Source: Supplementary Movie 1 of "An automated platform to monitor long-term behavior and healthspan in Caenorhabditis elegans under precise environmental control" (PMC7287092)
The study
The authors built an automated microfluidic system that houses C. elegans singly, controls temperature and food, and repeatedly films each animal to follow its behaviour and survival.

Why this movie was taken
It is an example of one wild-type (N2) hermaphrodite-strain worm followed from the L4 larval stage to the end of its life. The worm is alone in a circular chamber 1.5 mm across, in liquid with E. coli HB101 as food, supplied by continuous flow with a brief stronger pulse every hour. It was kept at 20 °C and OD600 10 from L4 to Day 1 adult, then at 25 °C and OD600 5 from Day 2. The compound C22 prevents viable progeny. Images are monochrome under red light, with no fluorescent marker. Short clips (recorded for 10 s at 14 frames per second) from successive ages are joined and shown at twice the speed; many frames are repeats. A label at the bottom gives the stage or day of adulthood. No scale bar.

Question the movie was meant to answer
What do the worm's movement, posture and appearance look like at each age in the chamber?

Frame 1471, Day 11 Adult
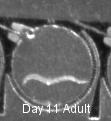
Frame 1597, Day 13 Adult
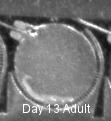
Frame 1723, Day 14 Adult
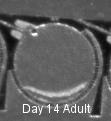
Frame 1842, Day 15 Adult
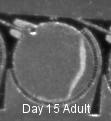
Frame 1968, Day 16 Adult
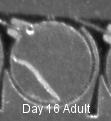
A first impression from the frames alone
Bending returns after about six days without clear muscle activity. Seen: the Day 11-16 clips show no clear active bending. On Day 17 one end then reverses its curvature (compare frames 2098 and 2186), and on Day 18 a bend near one end deepens (frames 2220 and 2273). Flow could swing a slack body but should not easily reverse curvature at one end while the trunk keeps its place. Established: very old worms can lie still yet respond to touch. Inference: the late stillness was partly a reversible state (quiescence, or fluctuating neuromuscular drive) and not steady decline. A movement-based death call made around Day 16 would have been wrong for this animal.

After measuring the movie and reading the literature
Old worm still bends after many quiet clips
A very old worm that showed no clear bending in six daily ten-second clips bent its body again on Days 17 and 18 before it finally stopped, which fits the sporadic late-life movement already known for this species.

The main tests are missing. We do not have the unshown Day 11-16 recordings, or killed worms under the same flow. So neither six days of inactivity nor muscle as the cause of the later bending can be proved here.

What is seen is clear. On Day 17 one end of the worm turns from bent one way to bent the other, from +58 to -20 degrees relative to the body behind it, while the trunk angle barely changes. On Day 18 the wall-side bend deepens from 40 to about 62 degrees, together with some whole-body rotation. A separate image test agrees: after the best rigid fit, 14-16% of the signal is unexplained on these two days, as on Day 10 when the worm plainly bends, against at most 5% on Days 11-16 and 1% on Days 19-24.

The six-day gap is six clips of about ten seconds, and all six lack clear bending. Filming was twice an hour, so nearly everything is unseen. The worm is displaced on Day 12 with its shape kept, probably by fluid. Its posture differs between neighbouring gap clips by 8-27 degrees, against 3-6 degrees after Day 19. That suggests activity between clips, but flow could do some of it: in Movie 2 posture changed between clips even after the last detected movement.

Resumed bending after at least two still clips occurs in 3 of 5 other movies: one N2, one daf-16 and one daf-2. It does not occur in two N2 movies. Their gaps are two to four clips, so this worm's is the longest, which speaks mildly for something more than chance.

The paper states the general pattern, sporadic low activity until death, and Fig. 2a plots one worm whose movement reaches zero and returns. Heat maps in Figs 3 and 4 show the same speckle. Death is called after two days without movement in 12-hourly samples, and for N2 the automatic and manual calls agree on average. For daf-16 the code is 1.3 days earlier. Whether this worm would have been miscalled is unknown. WorMotel defines lifespan by last movement (PMC5484621), and others say that old worms barely move though alive (PMC7660079).

My reading: a real late bout of bending, made to look like a recovery by sparse sampling. It would change if the unshown Day 11-16 recordings, including those after flow pulses, were silent.

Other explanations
1. A true multi-day reversible quiescent or low-drive state with recovery (about 7%). For: 6 of 6 clips without clear bending. Against: these total about one minute, and posture changed between them; no stimulus, pumping or neural test exists. 2. Passive bending of a limp body by flow on Days 17-18 (about 10%). For: an hourly pulse exists and clips after it may be included, Day 12 shows near-rigid displacement, and Day 18 includes rotation. Against: Day 17 tip and neck turn oppositely over the clip; the Day 19-24 body in the same chamber shows residual at most 0.01. Not excluded, as there is no killed-worm control and the final clips may not follow a pulse. 3. Stage shift, focus or label artefact (about 3%): shift was corrected and was at most 0.55 px on Days 17-18; two methods agree.

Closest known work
Nearest: PMC7287092 (source, opened), which states and plots sporadic late activity on this platform. PMC5484621 (WorMotel, opened, passages): images 30 min twice daily with blue light, defines lifespan as the last nonzero movement, reports low late-life activity; on agar. PMC7660079 (opened, passages): worms barely move in their last days though alive, so long monitoring or vibration is needed before calling death. PMC9524676 (opened, passages): weak-movement and alive-but-non-moving periods before death, with about 10% of life non-motile. PMC7251096 (opened, passages): live counts can rise again, there blamed on hidden or clumped worms and debris. PMC7939084 and PMC6834590 (search results only, not opened): sleep-like states in microfluidics. Left as new: only the posture details of this one animal.

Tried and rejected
Frame-to-frame difference separated weak movers poorly. The first midline pass gave a false 30 deg change on Day 16 from the moving label, corrected in a check. Counting Movie 3 as a repeat was dropped after the rigid-fit test (Day 18 residual 0.01). Day 12 as active crawling: not supported, shape kept. A general terminal rally: not supported, Movie 7 has no preceding gap. Rigid fit on daf-2 Days 13-14 failed because debris joined the worm mask (residual 0.39, 0.60 with no visible movement).

